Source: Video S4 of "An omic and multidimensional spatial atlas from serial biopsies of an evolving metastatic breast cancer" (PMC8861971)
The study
The authors profile serial biopsies from one person with metastatic breast cancer using omic assays, multiplexed staining and electron microscopy. They also film a cultured breast cancer line to study thin filopodium-like protrusions (FLPs) in living cells.

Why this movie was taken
It is a cell-culture companion to the still electron micrographs of the biopsies. It shows part of a live SKBR3 cell (human HER2+ breast cancer line), serum starved overnight. HER2 at the cell surface is labelled with trastuzumab carrying Alexa Fluor 647 and imaged by stochastic optical reconstruction microscopy (STORM), which builds each picture from single-molecule positions. The single panel uses a black-red-yellow-white colour scale; brighter presumably means more HER2 signal. EGF (10 ng/mL) was added just before imaging began, so there is no pre-EGF period and no untreated control in the movie. The printed clock runs from 0 to 245 s over 50 frames, about 5 s apart. Scale bar 1 µm.

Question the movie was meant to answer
What, if anything, happens to the HER2-labelled protrusions and the cell body in the minutes after EGF is added?

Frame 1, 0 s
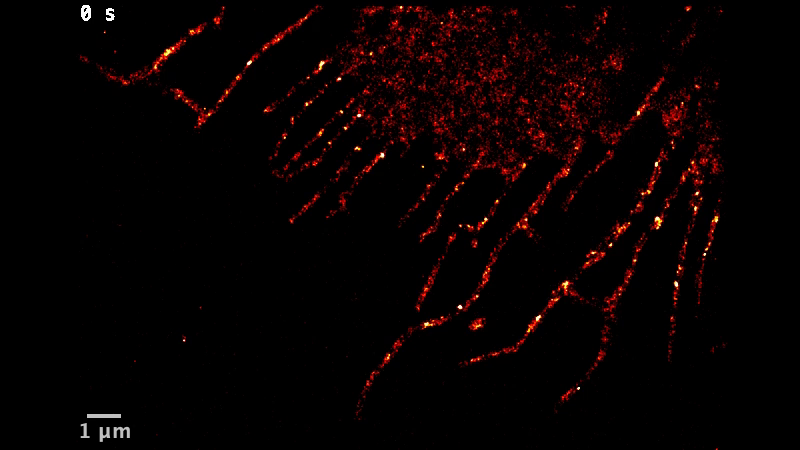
This SKBR3 cell carries amplified HER2, so its surface membrane is densely packed with the receptor, and fluorescent trastuzumab outlines both the edge of the cell body and the thin protrusions extending from it. Such protrusions are usually supported by bundled actin, which is not labelled here. HER2 has no known ligand of its own. EGF binds EGFR, which can then pair with HER2, and in other cells the resulting PI3K, Rac and PLCγ signalling remodels cortical actin within minutes. Overnight starvation should have lowered that signalling, so the movie asks whether EGF makes the protrusions grow, retract or merge, or the body spread between them.

At 0 s the cell already has many protrusions, most a few micrometres long and the longest about 10 µm, so EGF is unlikely to have created them. Several bend, fork or touch a neighbour, and the cell margin between their bases is largely open, without a continuous sheet joining them. HER2 is scattered across the body but looks denser and clustered along the protrusions. That could be real enrichment, or membrane wrapped around a narrow tube and projected into one line. Gaps along some protrusions may be sparse single-molecule sampling rather than breaks, and antibody-induced clustering is also possible.

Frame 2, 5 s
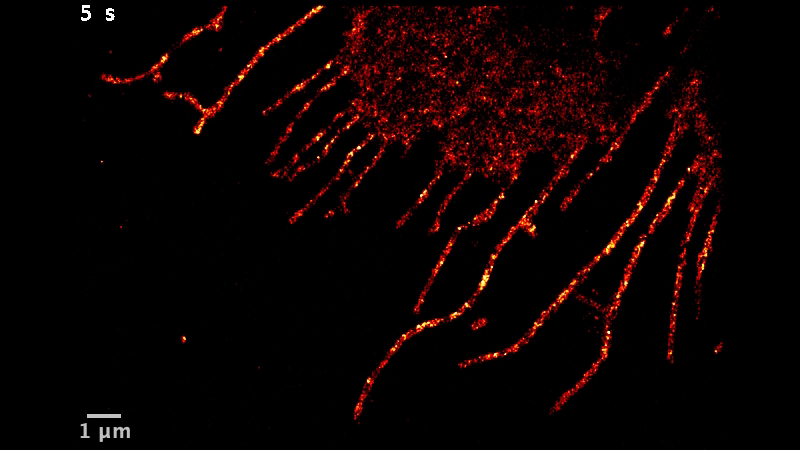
The protrusions are flexing and breaking contacts more than growing in these first seconds, and the cell body has not clearly advanced between their bases. Most long tips hold position while shafts shift. One kinked protrusion on the right has straightened, and the faint strand that joined it to its neighbour now seems to stop short of it, perhaps because the contact loosened. On the left, the tip of the outermost protrusion lies nearly 1 µm nearer the body, through bending, retraction or missed dim signal. The side arm that its forked neighbour sends toward it ends short of its shaft, and a small HER2 ring now stands out in the gap, possibly membrane left where the two touched. Fixed tips with mobile shafts would fit adhesion to the substrate at the ends, but adhesions are not labelled.

HER2 now traces most shafts almost continuously, supporting the earlier suspicion that gaps were sparse sampling; 5 s is too short to credit receptor delivery. EGFR phosphorylation can begin within seconds elsewhere, but actin remodelling usually takes longer, so this motion is probably baseline, though without a pre-EGF record that cannot be tested.

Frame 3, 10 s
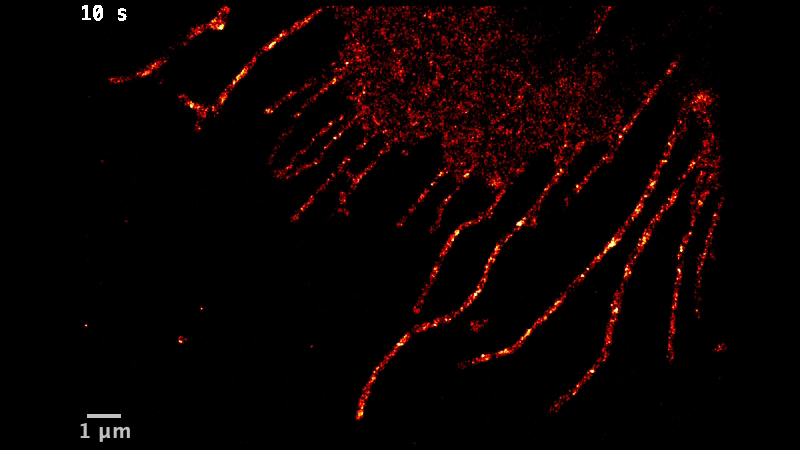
The protrusions are mostly rearranging along their shafts and side branches while the longest ones keep their tips in place, which strengthens the idea that the ends are held to the substrate. The faint side strand between two long protrusions on the right is no longer detected, so it has probably retracted or swung away, though a thin, sparsely labelled tube could also be missed. At the forked protrusion on the left, the side arm and end stub draw in by a few tenths of a micrometre, perhaps through local actin disassembly or membrane tension.

At the far right, HER2-bearing membrane that was diffuse now forms a clearer arch between two protrusion bases. This could be a membrane fold tightening, or simply denser sampling. HER2 again looks patchy along several short protrusions, as expected from sampling. The body margin has not clearly advanced, and nothing yet separates an EGF response from baseline motion.

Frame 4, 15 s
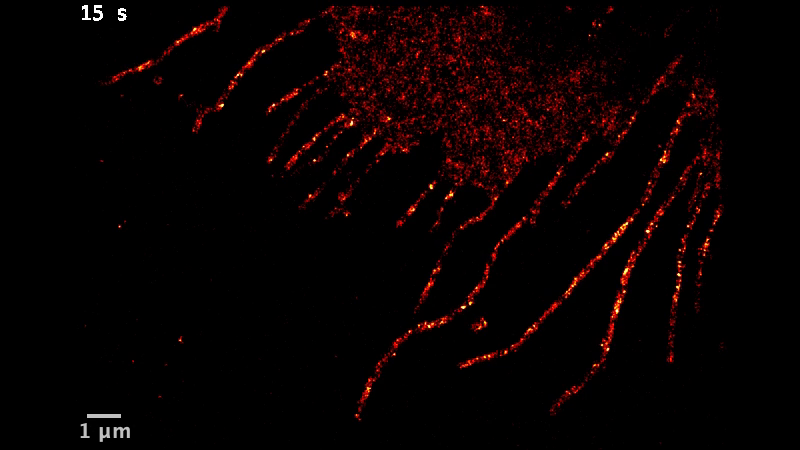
The protrusions are still reorganising in place rather than extending: the longest ones keep their tips within a few tenths of a micrometre while the shorter ones straighten and separate. On the left, two short neighbours that converged near their tips now run as distinct shafts, so they were probably touching rather than fused. The side arm of the forked protrusion is reduced to an isolated HER2 spot while its end stub persists. This continues its earlier drawing-in and fits branch retraction, although undersampling could exaggerate the loss.

Between two short protrusions, the cell margin now carries HER2 where there was mostly a single isolated spot, perhaps a small membrane bulge pushed out by local actin assembly. It covers only a few tenths of a micrometre and needs to persist before it counts as spreading. The arch noted at the far right is diffuse again, so it was not clear evidence of a tightening fold. An EGF effect remains unproven.

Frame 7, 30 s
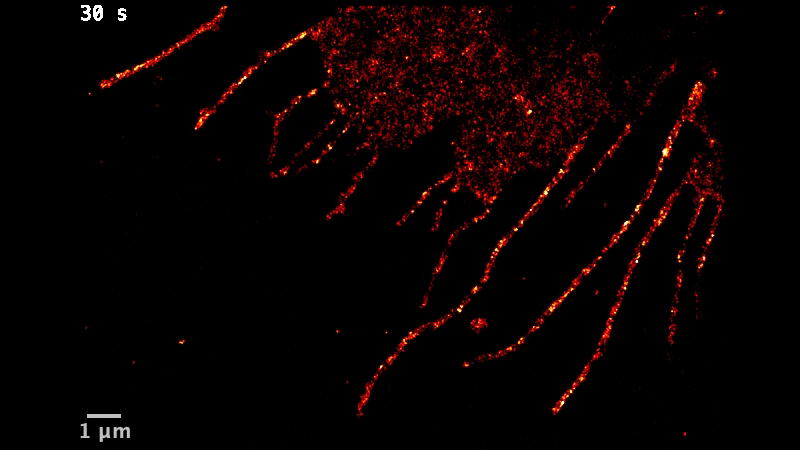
The cell loses one short protrusion over this interval while most long ones keep their tips and straighten, and its body changes shape without clear net spreading. In the cluster beside the body, a protrusion about 3 µm long shrinks to short remnants near its base and is then no longer traced by HER2. Most of this loss came in the first 5 s; stalling of actin assembly at the tip with continued rearward flow could cause it, although undersampling or lifting out of focus could exaggerate the speed.

Nearby, two neighbours give way to one sharply kinked outline, probably by touching; membrane fusion cannot be inferred. The left forked protrusion has straightened and its side-arm spot is gone, supporting branch retraction. A long right protrusion also loses its distal bend without its tip moving much, consistent with tension against an anchored end.

The small margin bulge has not grown into a sheet. The left flank advances by about 0.7 µm, while a notch opens in the lower margin beside the three-protrusion cluster, so local advance and withdrawal roughly offset each other. An EGF effect remains unproven.

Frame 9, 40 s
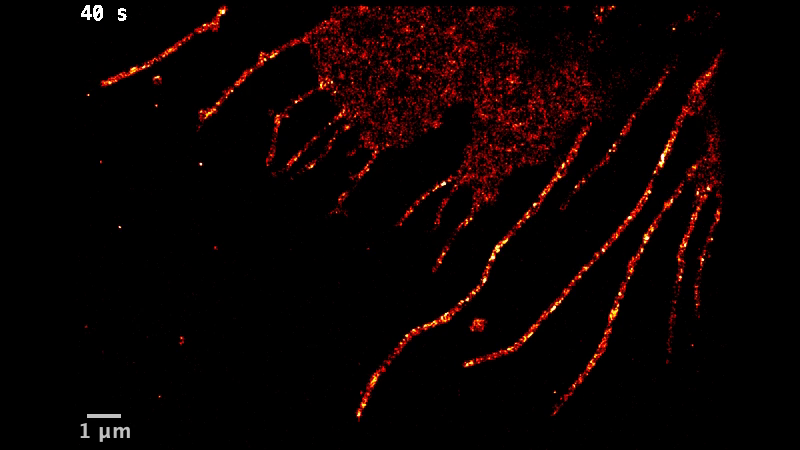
A second short protrusion retracts while the longest ones stay put. The kinked protrusion below the body loses its bend and shortens from about 3.5 to 2.3 µm. Nearly all of that loss comes in the first 5 s, and its tip then holds. Retraction of roughly 0.2-0.3 µm/s is faster than the rearward actin flow usually reported in filopodia. The tip probably released from the substrate and the membrane recoiled under tension, although a dim distal segment could have been missed. A pause afterwards would fit re-attachment or a balance of forces.

On the left, the two short neighbours that converged into one sharply kinked outline remain closely joined, so contact and fusion still cannot be told apart. The long protrusions' tips stay within a few tenths of a micrometre, as expected if they are held more firmly.

The body still shows no net spreading: the notch in its lower margin deepens by roughly 0.5 µm, while the left flank hardly moves. Short protrusions are turning over at different moments, so nothing here marks a coordinated EGF response.

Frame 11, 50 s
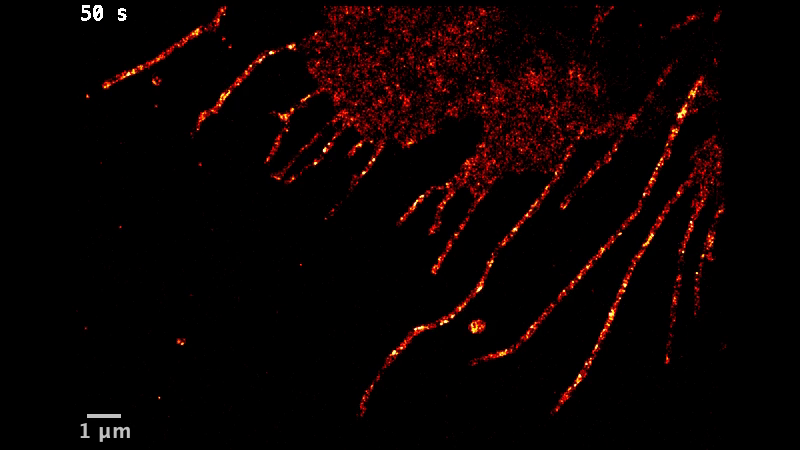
The cell body now spreads on its right flank, between protrusion bases, adding to the earlier advance of its left flank. Beside the long protrusion there, a small HER2-bearing bulge widens into a tongue about 1 µm across that meets the neighbouring shaft, while the margin also creeps outward along the long protrusion's base. Roughly 0.1 µm/s is plausible for Arp2/3-driven, lamellipodium-like protrusion, with the shafts perhaps guiding the membrane. Actin is unlabelled, however, and membrane settling into focus could look similar. The advance is not general: the lobe beside the three-protrusion cluster pulls back by about 0.5 µm.

At the far right, the broad web at one long protrusion's base and its arch to the next thin away, while HER2 fills more of the space between the adjacent bases, so membrane there is probably being redistributed. The longest protrusions' tips remain nearly fixed. The shortened protrusion below the body also holds its length, which fits re-attachment.

EGF-driven Rac signalling could produce such spreading at this time, but so could spontaneous ruffling; persistence and spread along the margin will be informative.

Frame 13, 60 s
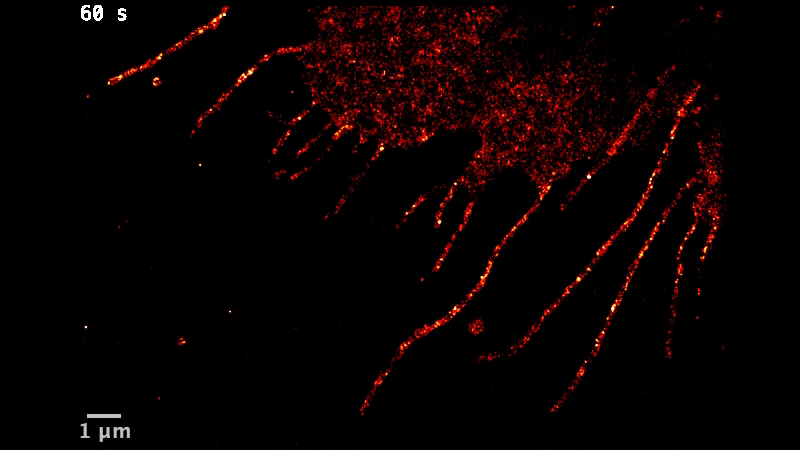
The cell body is now spreading at several places, so the advance beside the long protrusion on its right flank looks like a persistent event. There HER2-bearing membrane fills roughly another 0.5-1 µm between that shaft and its neighbour and wraps further down the shaft's base. The concave margin left of the three-protrusion cluster also advances about 0.4 µm, mostly in the last 5 s, and the far-right web extends between neighbouring bases. Near 0.1 µm/s, this fits Arp2/3-driven sheet protrusion absorbing the shaft bases, though actin is unlabelled. Web edges beside the cluster recede slightly, so the advance is uneven.

The longest tips stay nearly fixed, apart from one hooked end that becomes faint: the margin moves toward them while they neither extend nor clearly pull back. On the left, the kinked pair finally separates at 55 s, leaving a short side arm where the two met, as expected of contact without lasting fusion. The forked protrusion's own side arm is still not traced, so its earlier retraction stands.

Spreading at separate sites suits EGF-driven Rac signalling, but without a control spontaneous spreading remains possible.

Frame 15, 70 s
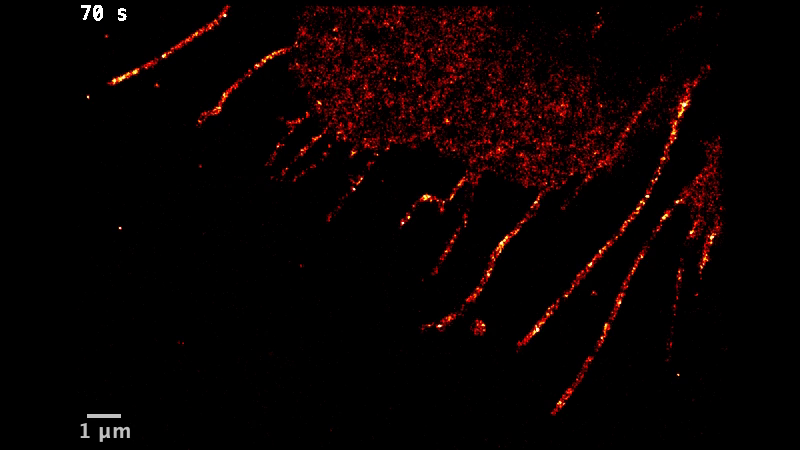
The cell now pulls back long protrusions while its body keeps spreading, so the earlier view that the longest tips are firmly held no longer applies to all of them. The longest central protrusion loses about 3 µm of HER2-traced length: roughly 1 µm in the first 5 s, leaving a sparse distal segment, then about 2 µm. The remaining tip lies near the shaft's former path, favouring retraction over bending. At up to about 0.4 µm/s, adhesion release with tension-driven recoil is likelier than actin flow alone, though missed dim membrane could exaggerate the loss. Its right neighbour loses its hooked end within 5 s, then holds, while the next long tip stays fixed.

Meanwhile, the body fills the concave margins on both sides of the three-protrusion cluster, by about 0.6 µm on the left, and its left flank also advances. This continuing advance strengthens the case for sheet-like actin protrusion. Coordinated spreading suits EGF signalling, but does not prove it.

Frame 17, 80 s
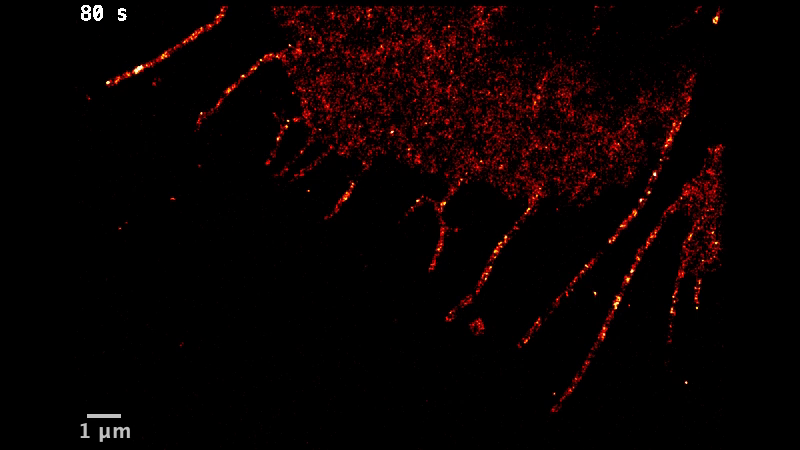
The cell body keeps spreading, now fastest on the right. HER2-bearing membrane closes roughly 1 µm of space to wrap the upper part of the long protrusion there, absorbing a thinner shaft on the way, while the far-right web advances about 1 µm between two short protrusions. Near 0.1 µm/s over two intervals, this supports sheet-like actin assembly guided by the shafts. The left flank also creeps out.

The short protrusion that lost its bend and shortened by 35 s keeps its tip, but its base is remodelled. Its upper shaft is no longer traced, and by 75 s it joins the kinked neighbour, leaving a side stub that then shrinks. The Y shape persists at 80 s, fitting two tubes zipping together under tension, though adhesion without membrane fusion would look the same.

The central protrusion just to its right, which lost about 3 µm by 70 s, loses another 0.8 µm within 5 s, then pauses, resembling stepwise tip release. The two longest beyond it stay anchored. An EGF cause remains plausible but untested.

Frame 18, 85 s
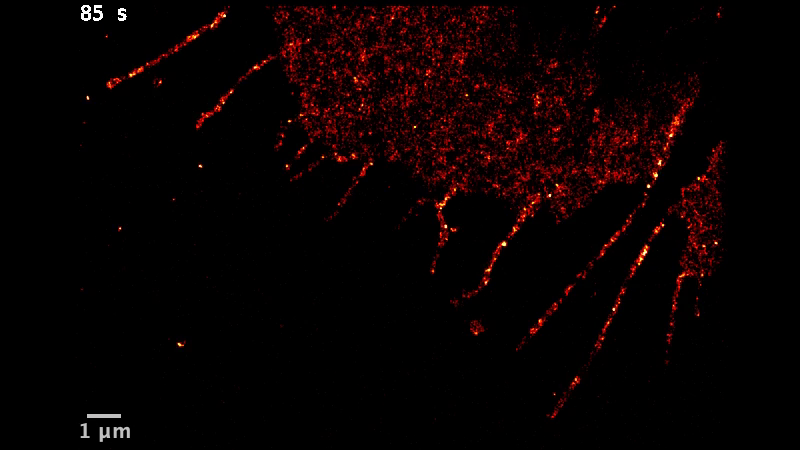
The cell body keeps spreading while its shorter protrusions keep shortening, so both trends from the previous interval continue. On the right flank, HER2-bearing membrane closes about 0.5 µm of remaining space and now borders the upper shaft of the long protrusion. The margin also advances roughly 0.4 µm between the Y-shaped protrusion and its right neighbour, and a blunt tongue beyond that neighbour extends by about 0.5 µm. This again gives about 0.1 µm/s, fitting sheet-like actin assembly, though actin is unlabelled.

That neighbour, which had paused, draws its tip in by another 0.5 µm or so and bends near its end, more like slack after partial tip release than smooth shortening. A small ring of HER2 lies just beyond it, but the ring has been there since 0 s, so this withdrawal did not leave it behind. The two longest protrusions still hold their tips. Beside the left flank, two short protrusions lose distal HER2, but sampling there is sparse.

Simultaneous spreading and retraction suits EGF-driven remodelling, but without a control remains inconclusive.

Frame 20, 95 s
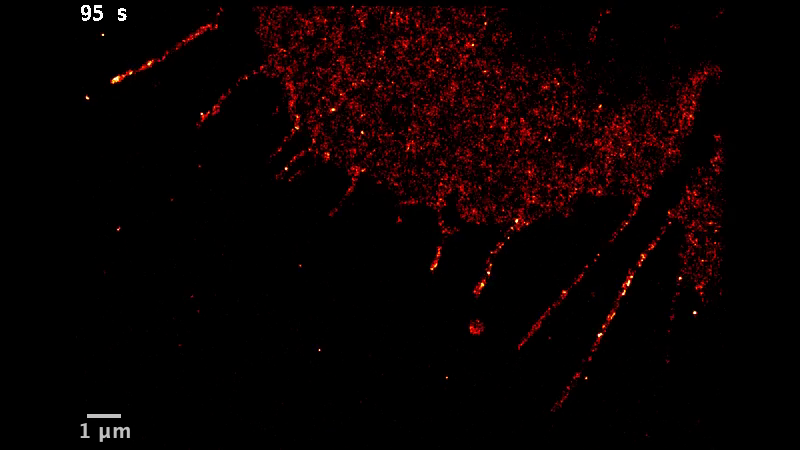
The cell body continues to spread and now takes in protrusion bases as it goes. Between the Y-shaped protrusion and its right neighbour, the margin advances about 0.7 µm in 10 s, catching up with the blunt tongue, which barely moves. The left flank gains about 0.5 µm, and the far-right web takes in a short shaft, mostly in the last 5 s. This still fits sheet-like actin assembly.

Along the upper part of the long right protrusion, the dense HER2 line broadens into body-like membrane. This favours tube projection over true enrichment as the source of some of its earlier density.

The Y protrusion's right neighbour shortens from both ends: the sheet covers its base while its bent tip withdraws about 0.7 µm in two steps and straightens, probably as slack is taken up. The HER2 ring beyond it stays put as the tip moves away, so the two are not visibly pulling on each other and the ring is probably attached to the substrate. The two longest protrusions essentially hold their tips. Spreading is now sustained at several sites, consistent with EGF signalling but still uncontrolled.

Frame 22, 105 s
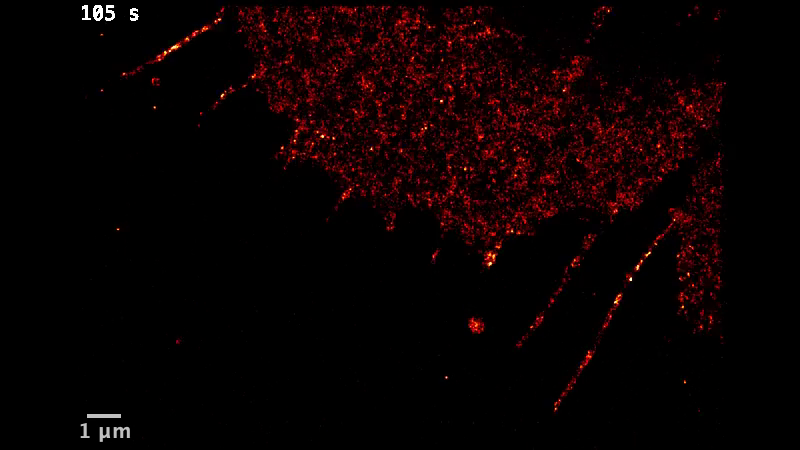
The cell body now consumes the remaining protrusions of its central margin from their bases while their tips pull back. The Y-shaped protrusion is reduced to a short remnant just beyond the advancing edge, which fills the notch at its base. Its right neighbour loses little tip length at first, then about 0.7 µm in the last 5 s, ending as a blunt, HER2-dense stub. That again suggests tip release, with membrane piling up as the tube shortens. The separate HER2 body outside the cell stays fixed throughout, as expected if it adheres to the substrate independently of this protrusion.

The far-right web advances about 1 µm, faster in the first half, and engulfs a thin shaft; the left flank gains roughly 0.4 µm. These rates still fit sheet-like actin assembly.

The two longest tips hold, but one shaft bows about 0.5 µm sideways as the margin moves down its base. Advancing membrane is probably giving it slack, though its junction with the body is poorly sampled. The broad conversion suits EGF signalling, still without a control.

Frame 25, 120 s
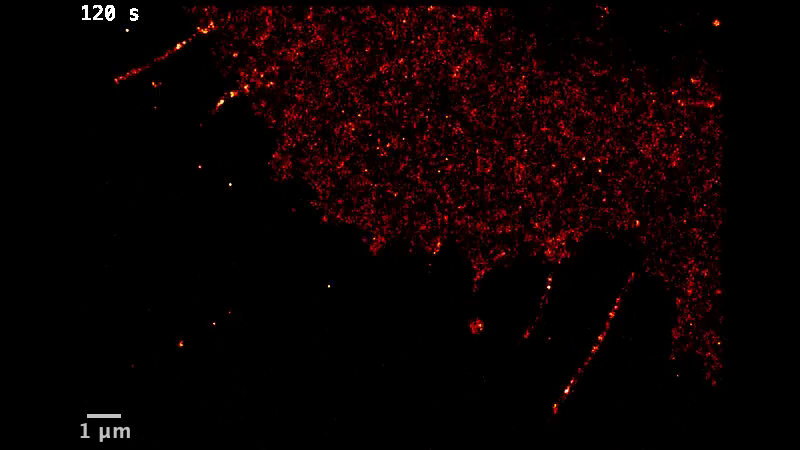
The cell now spreads along nearly its whole visible lower margin, turning separate advances into one broad front. The central edge gains about 1-1.4 µm in 15 s, steadily, and the far-right lobe extends by about 1.5 µm. Near 0.1 µm/s, both still fit sheet-like actin assembly. Most strikingly, the cleft between body and lobe fills with HER2-bearing membrane, mainly by 115 s, burying about 2 µm of the longest protrusion's base.

That protrusion's tip stays fixed and its exposed shaft is straight again because the bowed part is now covered. It is shortening by engulfment, not tip retraction. Its neighbour loses more than 1 µm the same way but withdraws its tip only about 0.3 µm.

The Y remnant merges into the margin, while the dense blunt stub becomes a pointed tongue reaching toward the fixed HER2 body, so tip release did not end advance there. This breadth strengthens the case for EGF-driven spreading, though without a control it cannot establish it.

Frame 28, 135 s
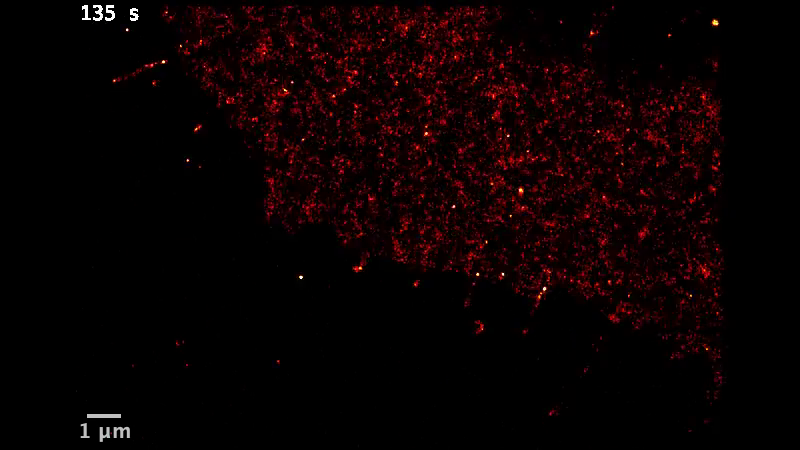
The cell continues its broad spread and now buries most of its remaining protrusions, with tips still largely in place. The lower right margin gains about 1.5-2 µm, and the left flank up to roughly 1 µm. The far-right lobe stops advancing and draws its tip back by about 0.5 µm, leaving a thin HER2 strand along its outer side, while the cleft beside it fills. The front therefore straightens, as expected if sheet-like actin assembly spreads laterally and membrane tension smooths the edge.

The upper-left protrusion keeps its tip but halves its exposed length, to about 1.5 µm, as the flank reaches its base; its neighbour leaves only a small HER2 remnant outside. On the right, the longest protrusion loses length at its base, then becomes sparsely traced in the last 5 s, though HER2 still marks its tip region. Thinning, drainage into the body or undersampling could explain this; tip retraction is not supported.

A thin HER2 strand links the margin to the fixed body outside, most clearly at 125-130 s. That body may be tethered to the cell, or the pointed tongue may only now have reached out and touched it.

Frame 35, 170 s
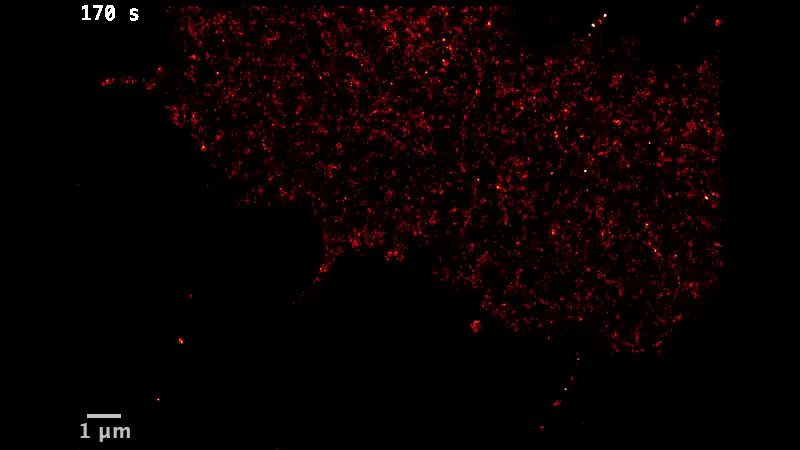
The cell's spread is now uneven: its front keeps advancing at some sites while other margin sections pull back, so its visible area stops growing. The left flank gains about 1-1.5 µm and the lower right margin roughly 1 µm. The central margin, however, pushes out a HER2-rich bulge by 150 s that recedes about 0.8 µm by 160 s, and the far-right corner withdraws about 1.5 µm. Such switching resembles protrusion-retraction cycles, probably where actin assembly loses to membrane tension and actomyosin pulling, although lifting out of focus could mimic withdrawal.

Beside the receding centre, the margin leaves a pointed, concave edge with a thin HER2 strand, suggesting a retraction fibre held at an adhesion. The margin nearly reaches the fixed HER2 body without moving it. The longest protrusion is traced again with its tip essentially in place, so its earlier fading was probably mostly undersampling rather than drainage. The upper-left protrusion lengthens by about 0.5 µm, a rare outgrowth.

HER2 looks sparser across the body, by about a fifth where membrane was always in view, but bleaching could explain this without internalisation. An EGF cause remains untested.

